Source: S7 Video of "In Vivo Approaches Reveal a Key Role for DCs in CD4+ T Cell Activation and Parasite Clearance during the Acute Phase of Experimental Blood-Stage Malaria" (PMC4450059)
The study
The authors deplete or image dendritic cells in mice infected with blood-stage Plasmodium chabaudi, to find out what these cells do in the spleen during acute infection.

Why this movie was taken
It is the infected counterpart of a movie of an uninfected mouse. Spinning-disk confocal intravital microscopy of the subcapsular spleen of an anaesthetised C57BL/6 CD11c-YFP mouse, starting 24 h after infection with mCherry-expressing parasites (the caption says intravenous, 1 × 10^8 infected red cells; the main text says intraperitoneal, 1 × 10^6). Green: YFP+ cells, used as the dendritic cell marker. Blue/cyan: transferred polyclonal CFP+ CD4+ T cells. Red: parasites in infected red blood cells. Single panel; a 28 µm depth was imaged in 4 µm steps. The printed clock runs from 0 to about 26 min over 80 frames, about 20 s apart (the caption says 60 min, 15 s apart). Printed scale bar 100 µm.

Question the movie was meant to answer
How do CD4+ T cells and YFP+ cells move, and what contacts do they make with each other and with parasites, one day after infection?

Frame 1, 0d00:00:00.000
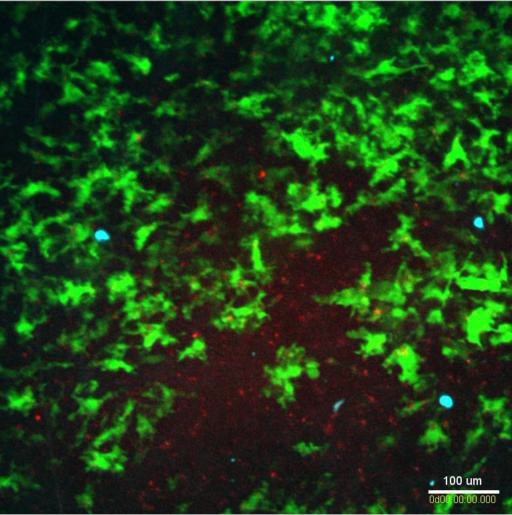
The subcapsular spleen filters blood: red cells percolate through the red pulp past phagocytes that remove damaged or infected ones. Dendritic cells that take up parasite material can present its peptides on MHC class II to CD4+ T cells, which normally crawl over them, pausing briefly unless their receptor recognises something. This movie asks whether early infection changes that search. Because the transferred T cells are polyclonal, few are likely to be parasite-specific.

At this moment, YFP+ cells form a dense network of branched, irregular bodies, some in clusters. In other work CD11c reporters also mark some splenic macrophages, so not every YFP+ cell need be a dendritic cell. Parasites appear as scattered mCherry puncta, most evident in a YFP-poor area with a diffuse mCherry haze, probably blood-rich red pulp. Some puncta coincide with YFP+ cells, consistent with capture or uptake, though overlap through a 28 µm depth could look the same.

CFP+ T cells are sparse: three bright, compact cells and a fainter elongated one, plus specks too small to call intact cells. The T cell in the close-up lies against YFP+ processes, a possible contact. Only later frames can show whether it is arrested or passing, and the T cells look large against the printed bar, so absolute speeds need caution.

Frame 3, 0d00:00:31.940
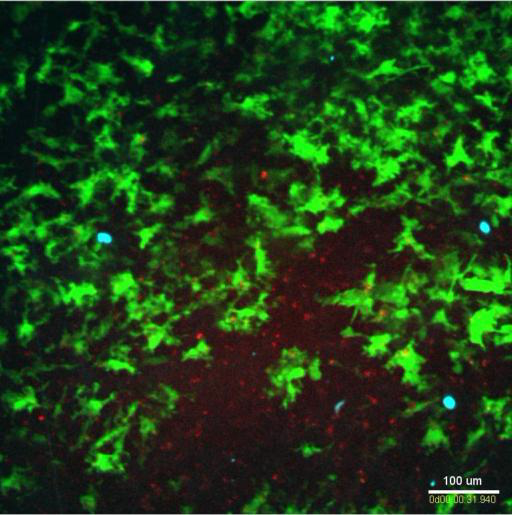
All three T cells are staying put beside their YFP+ neighbours. The whole tissue shifts together, probably from breathing or pulse, and the T cell in the close-up moves with it to within about a tenth of its own length, while its outline changes only slightly. The other two bright T cells also move almost entirely with the tissue. Half a minute cannot tell a pause from a stable contact.

The faint elongated CFP object and the specks stay put while the tissue shifts, so they are probably not cells in this tissue, correcting my earlier count.

The YFP+ cells keep their positions, as expected of a largely sessile network, but one at the edge of the blood-rich area is reaching out: a broad lobe on its side draws out into a bulb on a thinner neck, probably an actin-driven process sampling the blood-filled space. Several mCherry puncta travel with their YFP+ cells, strengthening the case for attached or ingested parasite material, whereas puncta in the blood-rich area are harder to match between frames, probably because some are moving in blood.

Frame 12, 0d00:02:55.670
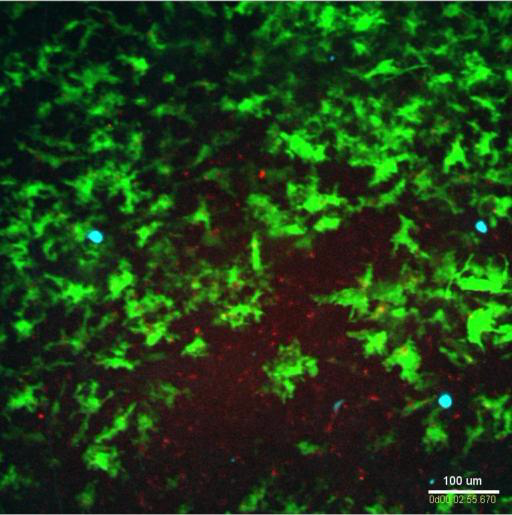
The three T cells are moving little: two keep their places among the YFP+ cells for over two minutes, while the one in the close-up stays still for nearly two minutes, then creeps about a third of its length toward the dim YFP+ body beside it, changing outline as it goes. It may be probing YFP+ surfaces, but physical confinement or poor cell condition could slow it too, and arrest need not mean antigen recognition. The lower T cell does not move, but a process from the YFP+ cell below it reaches up to its edge by 2:55, a possible contact made by the YFP+ cell rather than the T cell.

The YFP+ network is anchored but active. The border cell holds its bulb-tipped process out into the blood-rich area on a thin neck for about two minutes, then the neck thickens and the process begins to draw back by 2:55. This is probably actin-driven membrane sampling.

Parasites show at least two behaviours. A short row of puncta brightens in the YFP-poor area over about half a minute and then disperses, leaving one punctum that stays, which suggests infected red cells slowed or briefly held there rather than in free flow. Other puncta persist on or beside YFP+ cells, favouring capture, and one bright punctum holds its place with little YFP around it, perhaps lodged or inside an unlabelled phagocyte.

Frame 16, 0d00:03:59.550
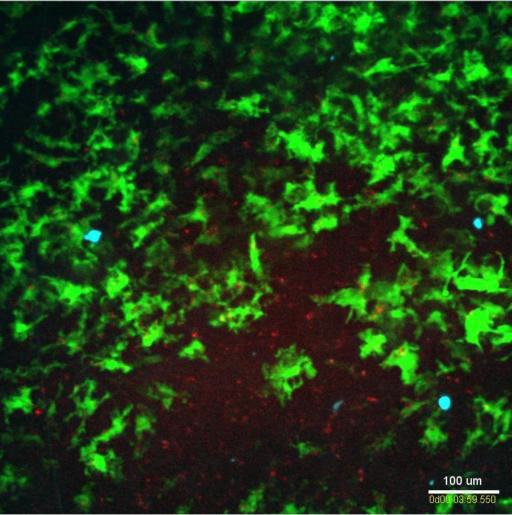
The T cell in the close-up is alive and probing, without travelling. Starting from a nearly round outline, it pushes a short protrusion toward the adjacent YFP+ cell within about 30 s, broadens it, then largely draws it back, while its body stays in place relative to its neighbours. This is probably actin-driven sampling of a nearby surface, and it argues against poor condition for this cell; whether the membranes touch cannot be resolved through the depth. The lower T cell stays round and still, while the third shifts only slightly and looks smaller, perhaps because it is leaving focus.

YFP+ cells keep remodelling from fixed positions. The border cell pulls its long process almost completely back into its body by about 3:30, so that reach into the blood-rich area lasted roughly three minutes and was reversible. The isolated cell in the blood-rich area develops a clearer gap between its lobes.

The lone bright mCherry punctum, steady until 3:12, dims and is gone by 3:43, so my suggestion that it was lodged or ingested holds only as a temporary stop; release or movement out of focus could explain it. By contrast, the punctum beside a small YFP+ cell persists, consistent with retention.

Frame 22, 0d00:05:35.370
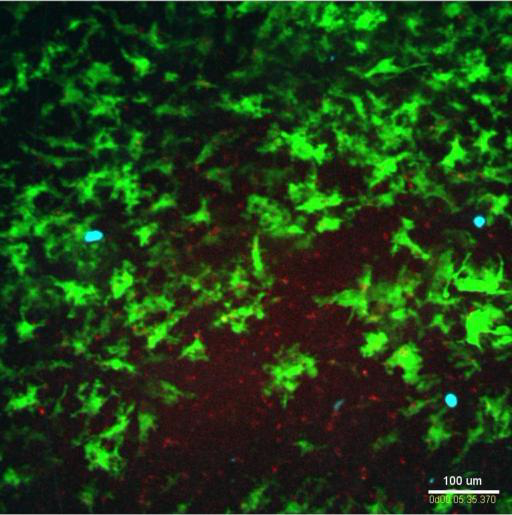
All three T cells remain local, and the probing cell is the one clearly changing shape. It again pushes a protrusion toward its YFP+ neighbour, then flattens into an oblong while its body edges only a fraction of its length toward that neighbour. This is probably repeated actin-driven probing, though elongation without net migration leaves contact versus confinement unresolved. The lower T cell moves only with the tissue; it looks oval for a single interval while the tissue is jumping sideways, which probably smears it, so it has still not moved, with the YFP+ process from below at its edge. The third cell regains its size in nearly the same place, so its earlier shrinkage was probably a change in depth rather than departure.

YFP+ cells remain anchored: the isolated one in the blood-rich area narrows the gap between its lobes, reversing part of its earlier opening.

Several mCherry puncta in the blood-rich area keep their places, so some parasite material there appears held, perhaps adherent, trapped or inside unlabelled phagocytes. The punctum beside the small YFP+ cell also persists.

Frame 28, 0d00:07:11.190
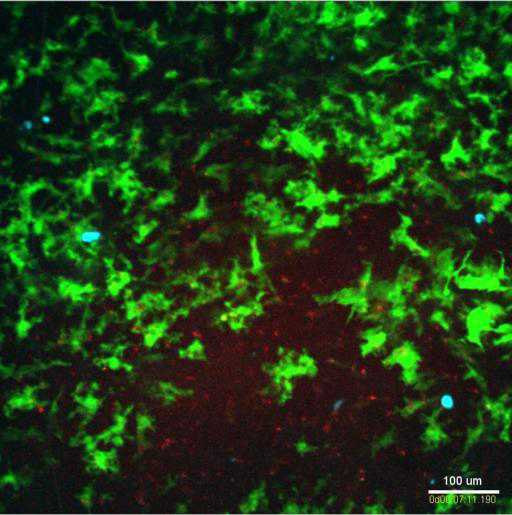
The resident T cells still search locally while CFP+ material newly enters the imaged volume. Two small CFP+ objects, one dimmer, appear side by side in the YFP-poor upper-left tissue within a single interval of about 16 s. They are probably T cells arriving by flow or from another depth, or one fast cell caught twice during the depth scan; later frames must decide.

The close-up T cell stays elongated beside the same YFP+ processes, so its probing posture now lasts over 90 s without travel. The lower T cell moves little beyond the tissue drift. The third shrinks again and becomes irregular, with a dimmer side lobe, consistent with crawling in depth or reshaping.

Below the close-up T cell, a YFP+ cell opens a gap in its body and spreads thin, curved processes upward over about a minute, probably membrane remodelling. Fine processes sharpen nearby too, so a focal shift may contribute. Several mCherry puncta remain in place, supporting retention.

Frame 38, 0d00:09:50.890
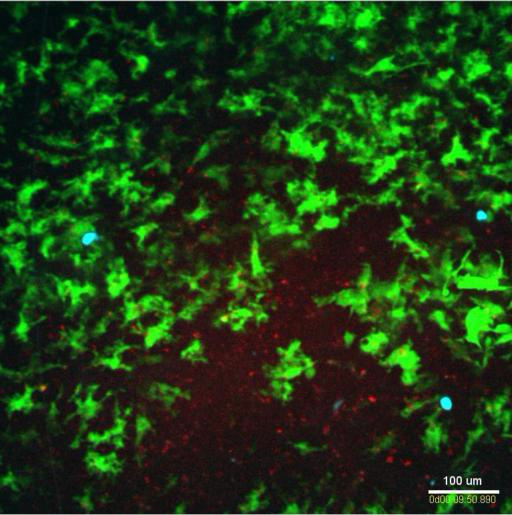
The YFP+ cell bordering the blood-rich area reaches out a second time and this time a separate body is left behind. By about 50 s it has sent out a lobe in the direction of its earlier, fully withdrawn process. The lobe is still joined to it at 7:59, but 16 s later a gap has opened, and a small YFP+ body then stays beside its source for over a minute and a half. The lobe may still be joined by a thin or out-of-focus tether, as the first process was by its narrow neck; shedding of a fragment, or a small second cell moving away, would look similar.

Of the two CFP+ objects that appeared together, only one remains by 7:27, farther along the line joining the pair. This favours my suggestion of one fast cell caught twice. It then nearly stops, fades and is gone by 9:03, probably leaving in depth.

The probing T cell stays elongated until at least 8:31, then draws in to a compact form beside the same YFP+ cells: retraction without departure. The other two T cells remain local, one with a side lobe that comes and goes. Several mCherry puncta persist, again favouring retention.

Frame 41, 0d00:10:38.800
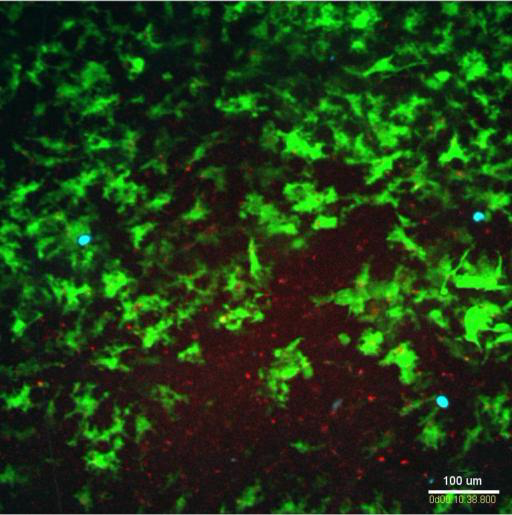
The T cells have gone quiet while the YFP+ network keeps reshaping. All three move only with the tissue, and the probing cell loses its last short side extension and becomes a smooth oval beside the same YFP+ cells. Its probing appears to come in bouts. Nearly eleven minutes of local residence is longer than a brief pass, but confinement, adhesion or a weak receptor signal would explain it equally well, and no new T cell enters to show what a passing cell does.

Below it, an arch of YFP+ membrane flattens and narrows the gap it enclosed, with mCherry signal along its rim. This is probably process retraction; engulfment is possible but unproven. The isolated cell in the blood-rich area extends a pointed process while its lower lobes become more open.

The small YFP+ body looks rounder but keeps its distance from its presumed source, making a cell moving steadily away less likely; a shed fragment or hidden tether remains possible. Several mCherry puncta stay put, both on YFP+ cells and apart from them.

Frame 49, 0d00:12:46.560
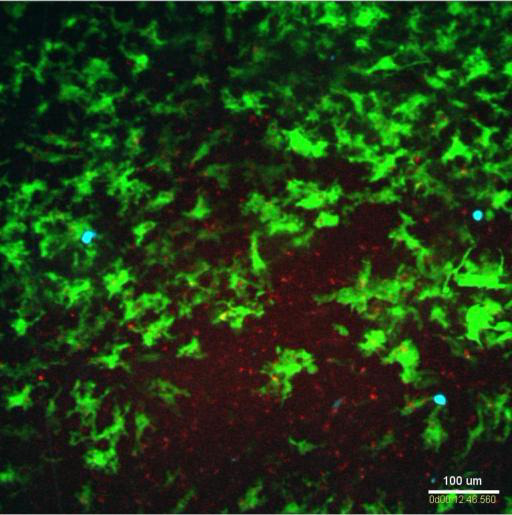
The T cells resume small movements while staying resident. The probing T cell pushes out a fresh side lobe by 12:46 without leaving its YFP+ neighbours, supporting probing in bouts. The lower T cell becomes pear-shaped at about 11:27, its narrow end against the tip of a YFP+ process, and edges only about a fifth of its length that way. It already had a process from the YFP+ cell below at its edge, so two YFP+ processes now meet it, both possible contacts unresolved in depth. The third draws in its side lobe and rounds up beside a small YFP+ body.

The small YFP+ body by the blood-rich area turns from round to pointed to elongated, at first toward its presumed source, and ends farther from it. I dismissed a small motile cell too readily; an inert fragment now looks less likely, though a tethered process still fits. The isolated YFP+ cell withdraws its pointed process, so that extension was transient.

mCherry signal appears beside YFP+ cells at two sites. One brightens by 11:42, then weakens or breaks up; the other lasts from 11:58 to 12:46. Capture is possible, but drift into focus would look similar.

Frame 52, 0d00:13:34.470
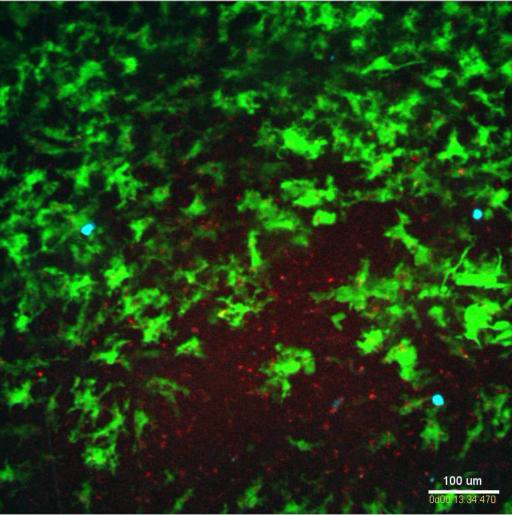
The T cells fall quiet again, while a small YFP+ body actively changes shape. The probing T cell keeps its side lobe for about 30 s, then draws most of it back and becomes compact by 13:34, having risen only about as far as the surrounding tissue. That is another probing bout without departure. The lower T cell rounds up but stays at the tips of the two YFP+ processes, so possible contact with the newer one has lasted about two minutes. The third barely changes.

Beside the blood-rich area, the small YFP+ body bends into a hook within about 16 s, then opens into a V with arms pointing toward the larger YFP+ cluster. Its centre moves close to its own length, continuing its earlier drift away from the cell it came from and bringing it nearer the cluster. This fits a small living cell, a tethered process or a fragment that is still contractile, and argues against inert debris.

A thin YFP+ strand becomes visible near the probing T cell, but the tissue there is deforming, so it may have come into focus. Parasite puncta near the isolated YFP+ cell persist, again consistent with retention.

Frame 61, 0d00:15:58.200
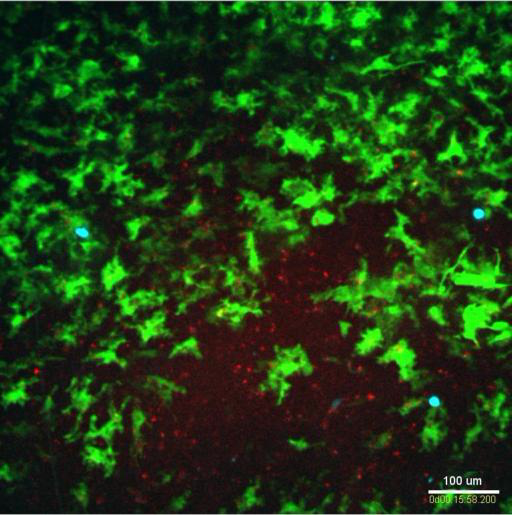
The probing T cell begins another bout, aimed at a different side, without leaving its YFP+ neighbours. It draws in its last lobe and is compact by 14:22, bulges on the opposite flank around 15:26, then becomes oblong on a turned axis, with its body moving little beyond tissue drift. This is probably repolarisation of its actin front, which fits local searching better than a fixed, one-sided contact. The YFP+ processes below it now form a loop around a gap, though refocusing could contribute.

The lower T cell remains near the YFP+ process tip, so possible contact there now exceeds three minutes; I still cannot infer antigen recognition. The third is slightly enlarged in place, perhaps from a depth change.

The small YFP+ body folds its V into a compact wedge and shifts about its own length against the drift, away from the cluster. This reversal favours a small motile cell, without excluding a tether.

Several mCherry puncta persist, including one on a YFP+ cell bordering the blood-rich area, again consistent with retention.

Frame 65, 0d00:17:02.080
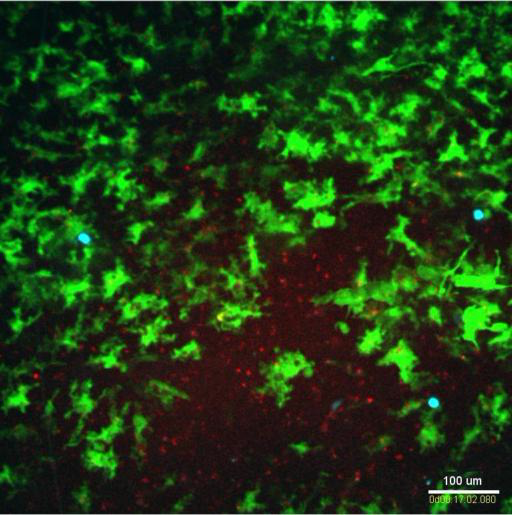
The repolarised T cell does not turn its new axis into travel. It stays oblong through brief changes of outline, and its body moves down only as far as the YFP+ cells around it, since this side of the tissue is sagging while the opposite side barely shifts. After 17 minutes this looks more like tethered or confined probing than search by migration, though antigen recognition remains untested. The YFP+ loop below it separates into short prongs, so that enclosure was transient or only in focus briefly. The other two T cells stay compact and in place, the lower one still near its YFP+ neighbour.

The small YFP+ body rounds up with little travel, so its motility, if real, is intermittent. In the cluster above the blood-rich area, YFP+ lobes fill the gaps between them, probably by membrane spreading.

Several mCherry puncta hold position or ride with the tissue, including one on the YFP+ cell at the blood-rich border, which supports retention. A new punctum above the probing T cell appears only in the last frame, too brief to call capture.

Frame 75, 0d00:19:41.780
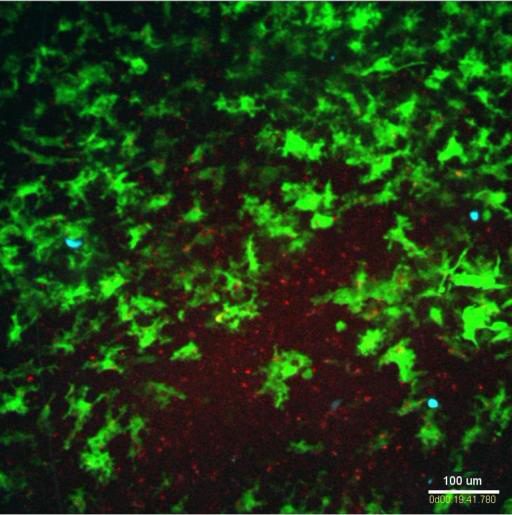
The probing T cell finally takes a step, so its turned axis did lead to travel, which I ruled out too soon. It pushes a faint process away from the blood-rich area by about 17:34, becomes dumbbell-shaped at 18:21, then carries most of its body into the leading end with a thin tail behind. By 19:41 it is a crescent curved against the YFP+ cell above. Beyond tissue drift it gains only about half to two thirds of its length. The order suggests actin-driven protrusion followed by rear contraction, perhaps squeezing through a narrow gap. This weakens tethering, but it still has not left its YFP+ neighbours.

The lower T cell stays round and in place. The third shrinks and shifts slightly only at the end, probably in depth.

The isolated YFP+ cell raises a thin upright process from about 18:00, with mCherry signal lodged in the notch between that process and the cell body through to 19:41. This looks like contact with, or the start of wrapping around, parasite material, though overlap in depth could imitate it. The cell also reopens a gap, which sets off more clearly the round YFP+ body that has sat on its flank since the start; lobes in the cluster above separate again. The small YFP+ body stays round. mCherry persists on the YFP+ cell at the blood-rich border, again favouring retention.

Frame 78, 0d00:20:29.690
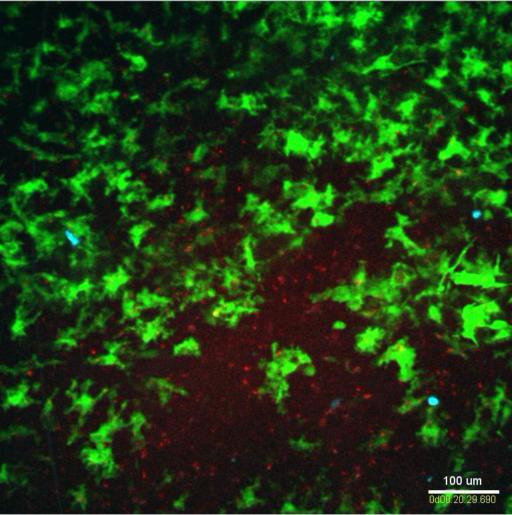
The probing T cell turns its step into a pivot rather than continued migration. Over about 50 s its crescent straightens: by 19:57 one end points obliquely toward the YFP+ processes above, and by 20:29 the cell is a narrow rod tilted into them. Its body gains little beyond the rising tissue. This is probably another turn of its actin-driven front around the same neighbours, so the last step was a local reposition, not the start of departure. The crescent did not last either, making a fixed curved contact with the YFP+ cell above less likely.

The lower T cell stretches from round to oval in place, and the third moves only with the tissue.

The small YFP+ body flattens without travelling. The isolated YFP+ cell thickens its upright process and gives it a bulbous tip, while mCherry signal stays in the notch at its base, strengthening the case that this cell is holding parasite material there. The round body on its flank lies against the upper lobe as before, and the frames cannot say whether it is a lobe of that cell or a neighbour.

mCherry remains on the YFP+ cell at the blood-rich border, continuing to favour retention over passing flow.

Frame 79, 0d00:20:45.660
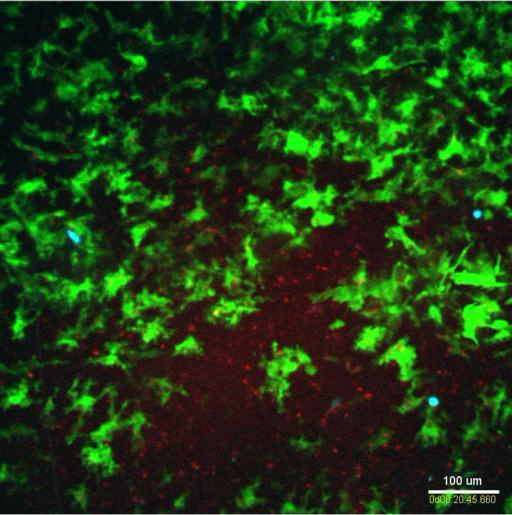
The system changes little in these 16 s, and the probing T cell pauses after its pivot. It remains a tilted rod among the same YFP+ processes and moves only about as far as the neighbouring YFP+ cells, so the new axis has not yet become travel. The lower T cell rounds up again without moving, so its stretch was brief; probably its cortex relaxed before a stable leading edge formed. The third only follows the tissue.

The small YFP+ body beside the blood-rich area changes most clearly, going from a flattened oval to a slanted wedge and edging slightly away from the large YFP+ cluster while the nearby isolated cell holds still. This renewed reshaping fits an intermittently motile cell, though a tethered process remains possible.

mCherry stays on the YFP+ cell at the blood-rich border and at the base of the isolated cell's upright process, again consistent with retained parasite material. A faint curved mCherry streak beyond the isolated cell has held its place and brightness for many minutes, so it is a fixed or trapped structure rather than an infected red cell passing in flow.

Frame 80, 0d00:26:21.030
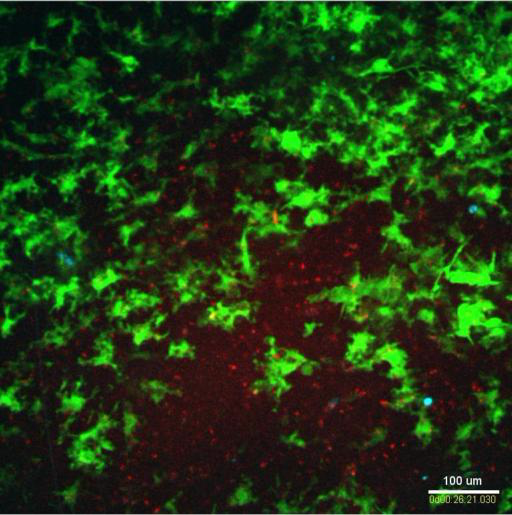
After a gap of more than five minutes without frames, the probing T cell has moved farther than in any earlier interval, yet stays within its neighbourhood. By 26:21 it lies about one length from its last position, after allowing for tissue drift: it is off the YFP+ body it had lain against and over the YFP+ prongs just below. It is dim and ragged. It is probably crawling partly in depth, since nearby YFP+ cells stay bright, though its path and even its identity across the gap are inferred. Its long stay against one YFP+ body was therefore reversible, but this is a short move, not departure from the area. The other two T cells follow the tissue, though the third dims, perhaps also in depth.

The small YFP+ body becomes lobed and moves over a length farther from the cluster with no visible link, favouring a slow motile body over a tethered process. The isolated cell's bulb-tipped process is still there, with mCherry still at its base, so that association outlasts the gap.

mCherry also persists on the YFP+ cell at the blood-rich border, supporting retention. A new mCherry rod overlaps a YFP+ cluster, and bright puncta in the blood-rich area rise from about 20 to about 35; capture and accumulation are possible, but a different depth could contribute. With three T cells, antigen recognition remains undecided.

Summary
The spleen holds blood-borne parasites near sessile phagocytes, while T cells search those cells for antigen. Here, YFP+ cells formed an anchored network that kept remodelling, probably through actin. A cell bordering the blood-rich area pushed out a bulb-tipped process and withdrew it (0:32 to about 3:30), then sent out another lobe that left a small separate body (by 8:15). The isolated cell in the blood-rich area opened and closed gaps, and from about 18:00 raised an upright process with mCherry lodged at its base, still there at 26:21. Some mCherry puncta in the YFP-poor area were brief, while others stayed on YFP+ cells or moved only with the tissue, consistent with retention.

Three CFP+ T cells barely travelled. One probed beside the same YFP+ cells in bouts (3:59, 5:35, 12:46), turned its axis (15:58), stepped (18:21–19:41), pivoted (20:29), and after an unfilmed gap lay about one length away, dim and ragged (26:21). The lower one hardly moved, met by a YFP+ process from below (from 2:55) and by a second at its side (from about 11:27). The third stayed local, dimming by the end. A brief CFP+ visitor appeared by 7:11 and was gone by 9:03.

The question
Partly answered. YFP+ cells stay in place and move mainly their processes (compare 0:00, 12:46 and 26:21). The T cells are slow, with long stays beside YFP+ cells and shape changes without travel (5:35, 12:46, 17:02); one shifts by about a length at the end, so its stay was reversible. mCherry staying with the border cell (12:46, 17:02, 26:21) and with the isolated cell's process (18:21–26:21) supports parasite contact or uptake.

The slowness cannot be put down to infection from these movies. In the companion movie of an uninfected mouse, most of the few T cells that could be followed also moved only about a tenth to a fifth of a cell length in two minutes, with occasional larger steps, although its caption describes them as actively moving. Membrane contact, ingestion and antigen recognition are unresolved, because signals overlap through 28 µm and only three T cells could be followed. The clock, caption and scale also leave speeds uncertain.

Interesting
1. The small YFP+ body beside the blood-rich area emerges from a larger cell's lobe (7:59–8:15), changes from hook to V to wedge (13:02–15:58), then moves away from the cluster (17:02 to 26:21). It stays only about half the size of the T cells in area. It could be a small motile cell that had lain against the larger one, or a living piece that pinched off. Sure that it changes shape and moves, unsure whether it is a whole cell. Test: add nuclear and monocyte labels, and image in thinner steps.

2. The T cell probes in different directions before shifting. It could be repeatedly sampling one neighbourhood, or be confined by it. Sure of the shape changes, unsure of the cause. Test: calcium reporters, MHC class II blockade, and parasite-specific versus irrelevant T cells.

3. Some mCherry puncta stay put away from YFP+ cells, and bright ones rise from about 15 at the start to about 35 by 26:21. Unlabelled red pulp macrophages could be holding parasites. Fairly sure of retention, unsure of accumulation, since depth may shift. Test: F4/80 labelling, a vascular dye, and macrophage depletion.

